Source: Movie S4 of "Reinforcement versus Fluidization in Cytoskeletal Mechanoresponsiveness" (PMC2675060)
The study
The authors grow isolated human airway smooth muscle cells on soft, collagen-coated polyacrylamide gels, stretch them briefly by pressing an indenter into the gel, and measure how the forces the cell exerts on the gel change over time. They compare homogeneous stretch (ring-shaped or parallel-plate indenter) with non-homogeneous stretch (microneedle).

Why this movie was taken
It is part of the tests of the role of calcium in the response to stretch. The cell was loaded with the calcium dye Fluo-4 (greyscale, brighter when calcium rises) and imaged through a 20x objective before and after one transient non-homogeneous stretch, applied and released between t = 1 s and t = 11 s. No drug treatment is stated. A companion movie shows homogeneous stretch. Single panel, 9 frames; the printed clock runs from 1 s to 210 s, and the frame spacing is not stated and may be uneven. Scale bar 25 µm.

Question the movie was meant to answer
Does the calcium signal in the cell change after a brief non-homogeneous stretch, and if so, when and where?

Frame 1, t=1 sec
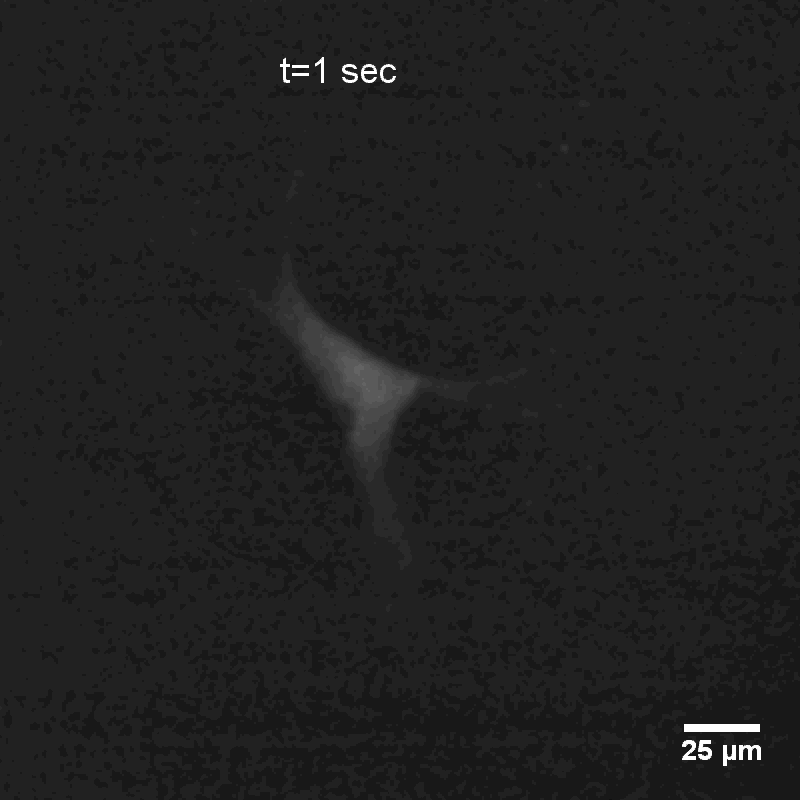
This airway smooth muscle cell is at rest, before the stretch, and its Fluo-4 signal is low: faint in the cell body and barely above background in the arms. The cell grips the collagen-coated gel through adhesions, probably concentrated toward the tips of its arms, and actomyosin bundles pull between them. The concave edges spanning the arms fit a cell under tension. In smooth muscle generally, calcium sets much of that tension: it enters through membrane channels or leaves the sarcoplasmic reticulum, binds calmodulin and activates myosin light-chain kinase, which switches on myosin; pumps then return it to its resting level.

The microneedle will deform the gel unevenly, so different parts of the cell will be strained by different amounts. The test is whether that opens a calcium source, such as stretch-activated channels or internal stores, and whether any rise stays local or spreads through the cell.

For now, the signal grades smoothly from the centre to the arms, with no distinct hot spot or wave front. The brighter centre probably reflects a thicker body holding more dye, perhaps including the nucleus, because Fluo-4 intensity depends on dye amount as well as calcium. This frame is therefore the baseline against which each region must be compared.

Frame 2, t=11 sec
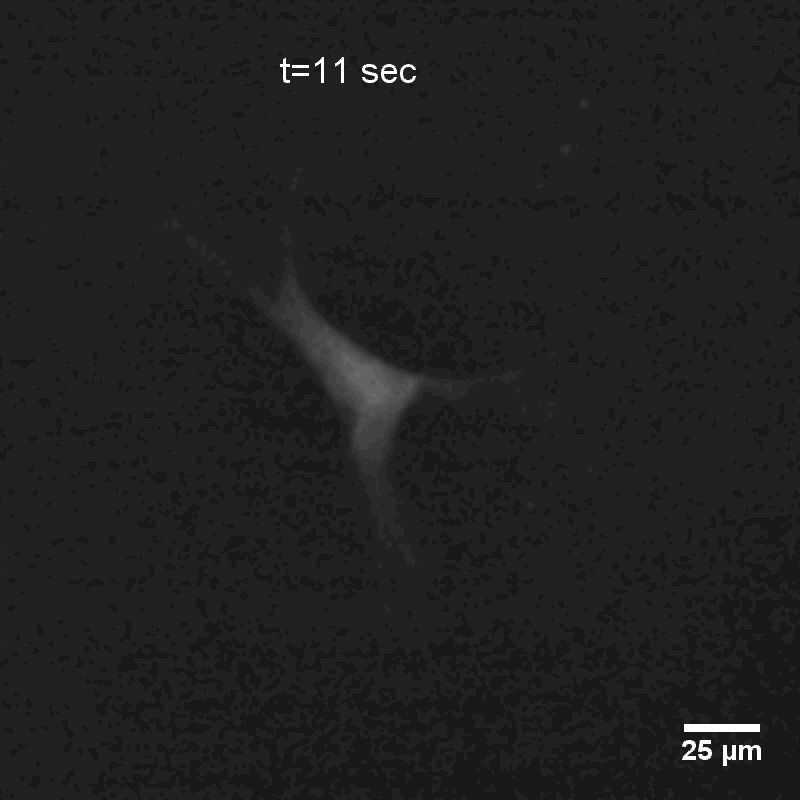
The cell has been stretched and released, and its calcium is probably already slightly raised: Fluo-4 above background is about 12% higher than at rest in the centre of the body and about 8% higher in the surrounding cytoplasm. This is no surge. The signal still fades smoothly into the arms, with no hot spot or wave front pointing to the place of greatest strain. Refocusing is an unlikely cause, because the light summed over the cell has risen too, by about 9%, whereas a focus shift mainly spreads the same light differently. One pre-stretch frame cannot exclude a spontaneous fluctuation.

A thin process beyond one end of the cell now shows as a faint, broken line. It is unlikely to be new growth within 10 s, and more probably a thin arm near the detection limit.

The cell keeps its outline and its arms stay extended, so its main attachments appear to have held. That does not mean its tension is unchanged, because actomyosin bundles can lose force without an immediate change in shape. A large, sustained entry through stretch-activated channels or membrane tears looks unlikely so far, but a modest entry or store release fits, and a brief pulse during the stretch could have been missed.

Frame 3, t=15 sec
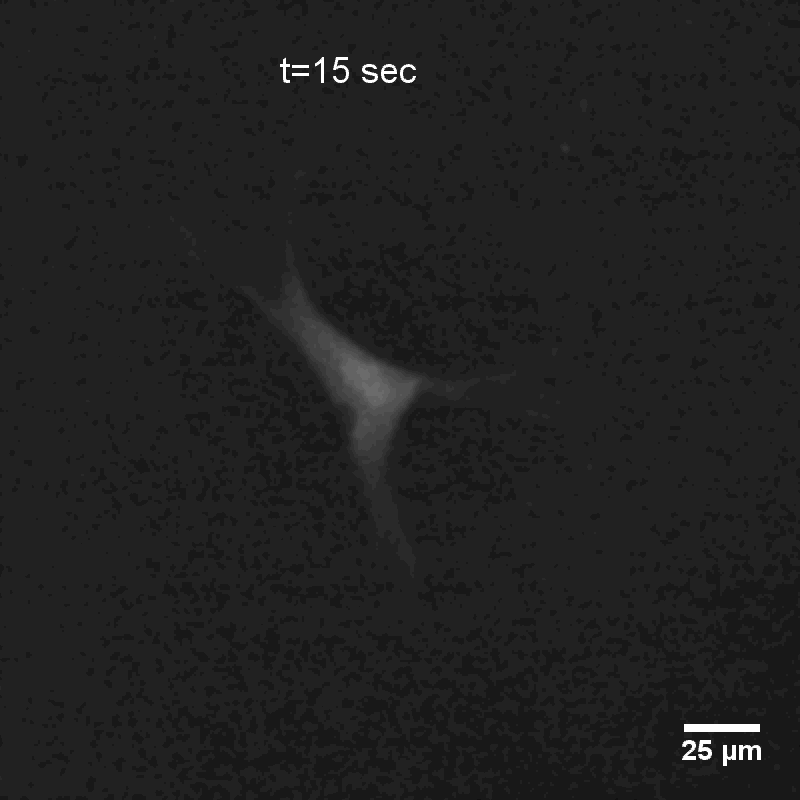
The cell keeps its small calcium rise and adds to it only in the centre 4 s later. Fluo-4 in the central patch is about 18% above the resting frame, up from 12%, while the surrounding cytoplasm stays about 8% above rest, with the same smooth fall-off into the arms and no front travelling from one region to another. The arm below the body looks more continuous and the faint process beyond the opposite end has become harder to see, but both lie so near background that they say little about local calcium.

In airway smooth muscle generally, store release through IP3 or ryanodine receptors can spread through a cell within seconds, so a strong regenerative response triggered by the stretch would probably be showing by now. A small diffuse rise fits better with a modest entry or leak that pumps are partly countering. The arms also hold their positions, with no visible contraction or detachment, although shape alone cannot reveal a change in traction.

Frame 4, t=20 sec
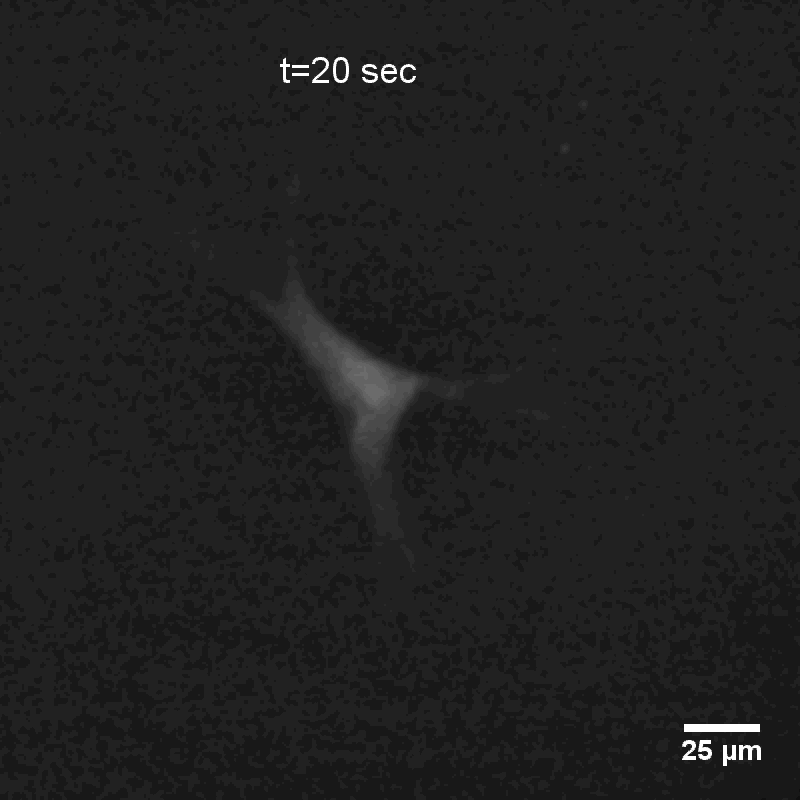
The cell's calcium holds at the slightly raised level of 5 s ago, so at least 9 s after release the response is neither building nor being cleared. Fluo-4 in the centre stays about 18% above the resting frame and the whole cell about 10% above it, the arms remain faint, and no region brightens or fades relative to the others. The earlier brightening has thus persisted over three frames, which makes a one-frame flicker unlikely.

A steady raised signal probably means that calcium entry or leak into the cytosol is balanced, at a slightly higher level than before, by pumps in the plasma membrane and sarcoplasmic reticulum. The extra signal is greatest in the centre of the body, not at one arm, so the uneven strain has left no calcium gradient that marks where it acted, though very local signals at adhesions could be missed. If traction is changing in this window, it need not follow a cell-wide calcium rise: strain could alter actin crosslinks and myosin binding directly. The unchanged outline cannot test that.

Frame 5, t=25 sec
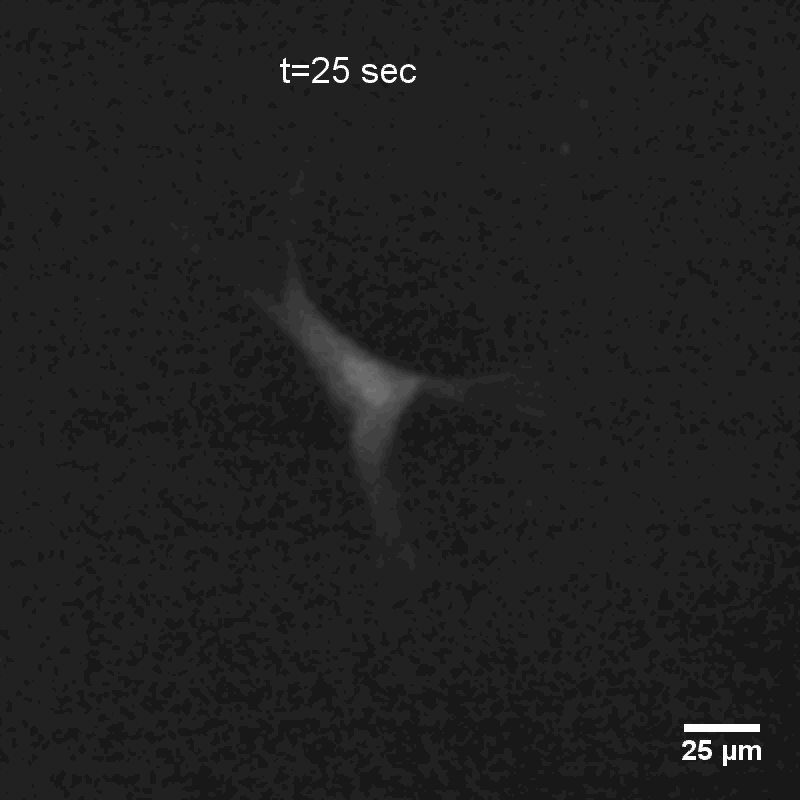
The cell's calcium signal resumes a slow rise at least 14 s after release, with no surge. Fluo-4 in the central patch is now about 24% above the resting frame, up from 18%, and the patch looks broader; the surrounding cytoplasm has risen less, to about 12% above rest. Neither a wave front nor a new hot spot accompanies it. The dim arms differ mainly in how continuous their thin ends appear, which at signals this close to background says little about calcium or about attachment.

The gradual climb argues against an explosive store release triggered by the stretch. Such releases usually reinforce themselves, because calcium promotes more release through IP3 and ryanodine receptors, so they tend to rise within seconds and spread. A slow entry, including one that refills stores, or a weak leak from the stores fits better, but Fluo-4 alone cannot tell these sources apart.

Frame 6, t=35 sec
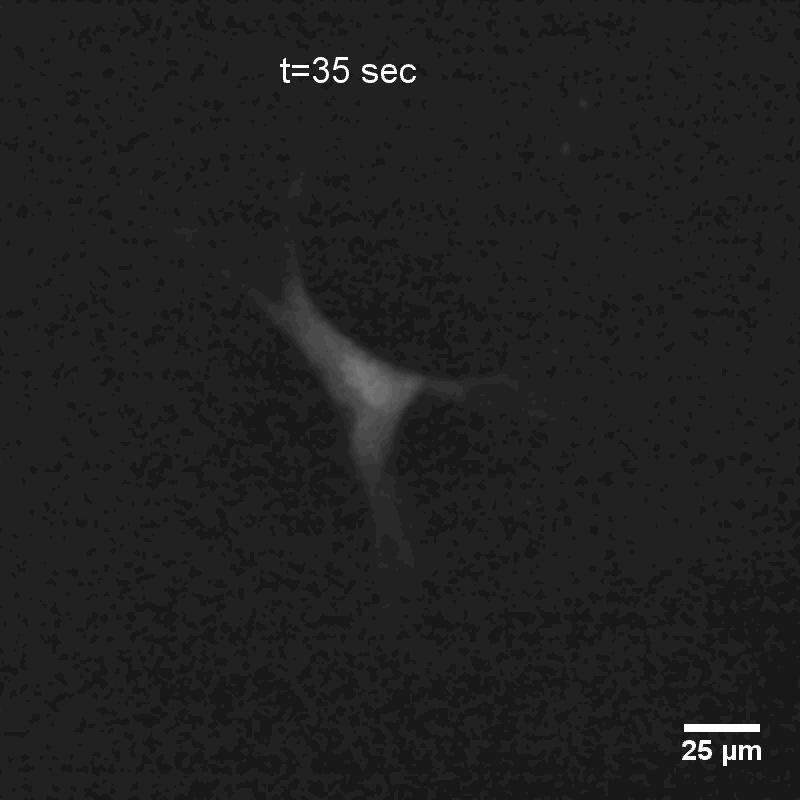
The cell's calcium signal keeps climbing slowly at least 24 s after release. Fluo-4 in the central patch is about 31% above the resting frame, up from 24% 10 s ago, and the surrounding cytoplasm has now risen clearly as well, to about 20% above rest, including the part of the body running toward the upper arms. The signal still grades smoothly into the arms, with no hot spot. Successive small gains in one direction are not flicker, and the light summed over the cell has risen with them while its edges stay equally sharp, so this is unlikely to be focus. A slow calcium entry or store leak outpacing the pumps would produce it.

The lower arm shows a forked end, but the tip has not moved, so this is no sign of extension, and the signal there is too close to background to reveal local entry. With the arms still in place, the cell shows no visible shortening or detachment. In airway smooth muscle, contractile agonists typically raise calcium strongly and often set off repeated waves; nothing like that appears here, though a brief transient could fall within the 10 s gap.

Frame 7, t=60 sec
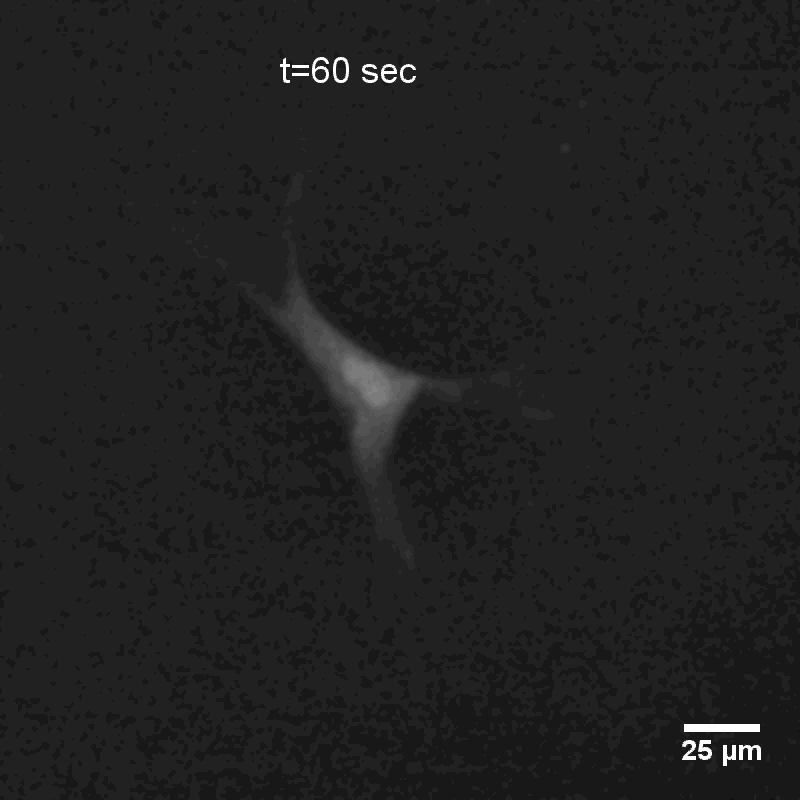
The cell's calcium signal has made its largest gain so far, at least 49 s after release. Fluo-4 has reached about 50% above the resting frame in an oval patch in the body, from 31% at 35 s, and about 30% above it in the surrounding cytoplasm, including the trunk toward the upper arms; the thin lower arm is too close to background to judge. The patch is probably the nucleus: calcium reaches it through nuclear pores, and in heart muscle cells Fluo-4 binds calcium more tightly there than in the cytosol (PMC6373492), so a rise through the whole cell could look strongest there. A focus change alone would not raise the light summed over the cell by a third with its edges equally sharp.

Together with the earlier steps, this makes a modest rise that builds over tens of seconds. It spreads smoothly, without a wave front, which fits slow calcium entry or a store leak better than an abrupt regenerative release, although a faster event could hide in the 25 s gap. The arms remain extended without visible shortening, although the fork of the lower arm is less distinct, which is too faint a change to call retraction.

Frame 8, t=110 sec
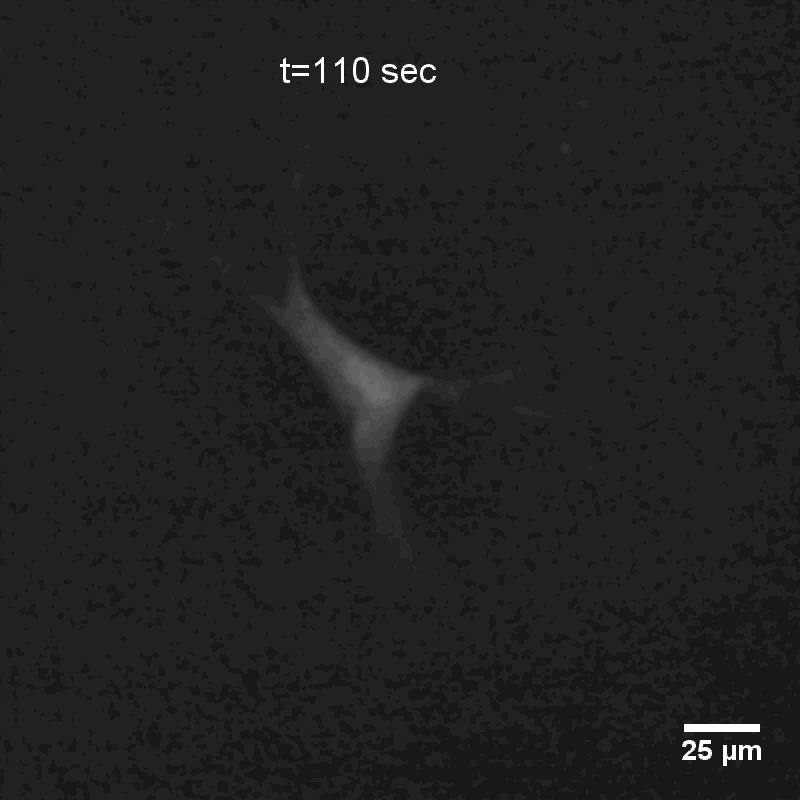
The cell has lost most of its calcium rise: at least 99 s after release, Fluo-4 in the central patch, probably the nucleus, has fallen from about 50% to about 18% above the resting frame and blends more into the surrounding cytoplasm, which has fallen from about 30% to about 10% above it. Whatever raised calcium has weakened, or the pumps have overtaken it; sustained store-refilling entry at the 60 s rate should have held the signal up.

The pumps in the plasma membrane and sarcoplasmic reticulum probably cleared the extra calcium, with the nucleus following as calcium left through its pores. Softer focus is not the explanation, because the cell's edges are at least as sharp as at 60 s and the light summed over the cell has dropped. Bleaching or dye loss could add to the fall but would not explain the rise before it. The 50 s gap hides both the time of the true peak and any brief transient.

The body and arm bases keep their outline, so no contraction or detachment is visible. The thin upper process is more broken, but it lies too near background to show retraction.

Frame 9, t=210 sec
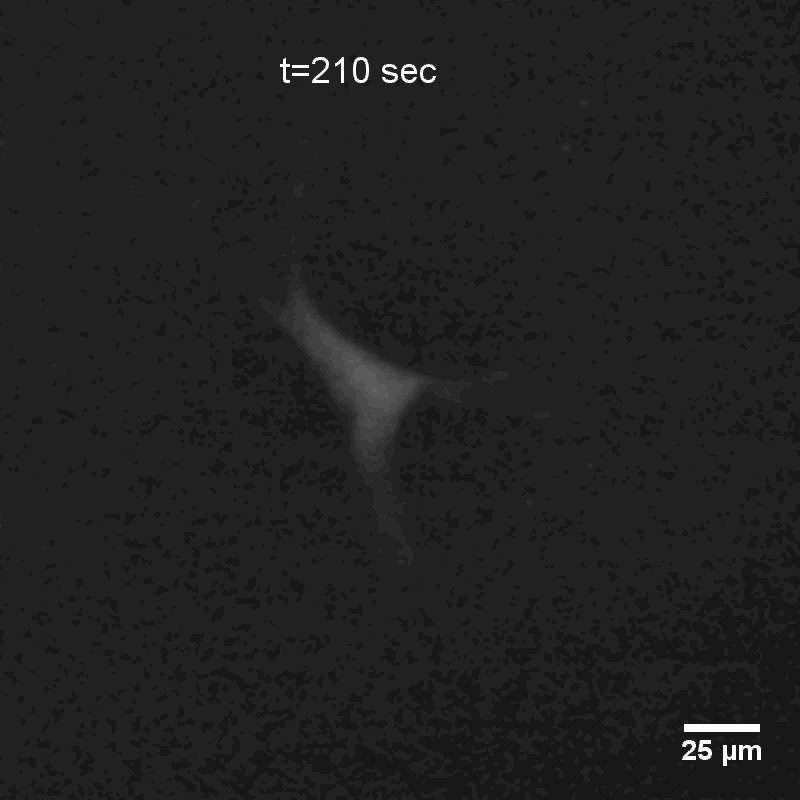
The cell ends the recording with its Fluo-4 signal back at, or just below, its resting level at least 199 s after release. The central patch, probably the nucleus, has dimmed from about 18% above the first frame to about 6% below it and stands out less from the cytoplasm, which has also come down to about 5% below its start; no hot spot or front appears. The pumps have probably finished removing the extra calcium. The small undershoot could be bleaching, dye leakage or slightly lower calcium, but not softer focus, because the cell's edges remain sharp.

The body and main arms keep their positions to within about 1 µm of the first frame, with no visible shortening or detachment. In the sampled frames, then, the uneven stretch was followed by a modest, slow and reversible calcium signal through the body of this cell, with no large or lasting one. A pulse during the stretch, or within the last 100 s gap, could have been missed. Any traction change, not measured here, would not need a sustained cell-wide calcium rise, and could come from direct strain on actin crosslinks and myosin.

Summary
Airway smooth muscle cells hold resting calcium low by balancing entry and store release against pumps. When calcium rises, it activates myosin through calmodulin and myosin light-chain kinase, raising tension. At 1 s this cell rests, extended between its arms. The stretch is over by 11 s, and no abrupt surge or travelling wave appears.

Calcium nevertheless appears to rise modestly. Relative to 1 s, Fluo-4 above background in the central patch, probably the nucleus, is about 12% higher at 11 s, level at 18% from 15 to 20 s, then 24% at 25 s, 31% at 35 s and 50% at 60 s. The surrounding cytoplasm follows with a smaller rise, to about 30%. By 110 s the centre is back to 18% above rest, and by 210 s about 6% below it. Focus does not explain this: the light summed over the cell rises by a third and falls again while its edges stay sharp. Slow calcium entry or a store leak, later overtaken by pumps, could produce it. The outline and main arms stay in place to within about 1 µm, although traction cannot be judged from shape.

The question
The signal does change after the non-homogeneous stretch. It is already slightly up in the first frame afterward, is highest in the 60 s frame and has returned to about baseline by 210 s. It changes throughout the body, most in the central, probably nuclear, patch; the thin lower arm is too faint to judge, and no hot spot or wave marks the site of strain. The 1, 25, 60 and 210 s frames show this best.

In the companion movie of homogeneous stretch, the cell's signal follows a similar course but a larger one, reaching about 2.5 times its starting level at 35 s and falling back by 110 s. That supports a real response and suggests that uneven strain is not required for it, although these are single cells and the companion's background and focus drift.

The true peak could lie anywhere between 35 and 110 s, and pulses during the stretch or in the long gaps could be missed. Brightness is not calibrated to calcium concentration. With one resting frame and no unstretched control, cause is not proven; airway smooth muscle cells can also show spontaneous calcium oscillations (PMC4190647).

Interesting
The rise is clearest in the probable nucleus. Calcium may enter through nuclear pores, and Fluo-4 may simply respond more strongly there: in heart muscle cells it binds calcium more tightly in the nucleus than in the cytoplasm (PMC6373492). I am fairly sure of the pattern and unsure of its cause. A nuclear stain, confocal sectioning and a nucleus-targeted calcium indicator would separate these.

Most of the rise builds over tens of seconds after the strain has ended. That could mean slow entry through store-operated or stretch-activated channels, or a weak store leak. In airway smooth muscle under cyclic stretch, ERK activation needs IP3 receptors and the store pump, but not store-operated or L-type channels (PMC9162487), so a store source deserves testing. I am fairly sure of the time course and unsure of the source. A ratiometric dye with faster sampling, calcium-free medium, channel blockers and store depletion would test it.

The main arms keep their positions while the signal rises and falls. Either the rise is too small to drive shortening, or tension changes without movement against the gel and firm adhesions. I am fairly sure of the stable outline, but not of the tension. Simultaneous traction and calcium imaging, with and without a calcium buffer such as BAPTA, would tell.

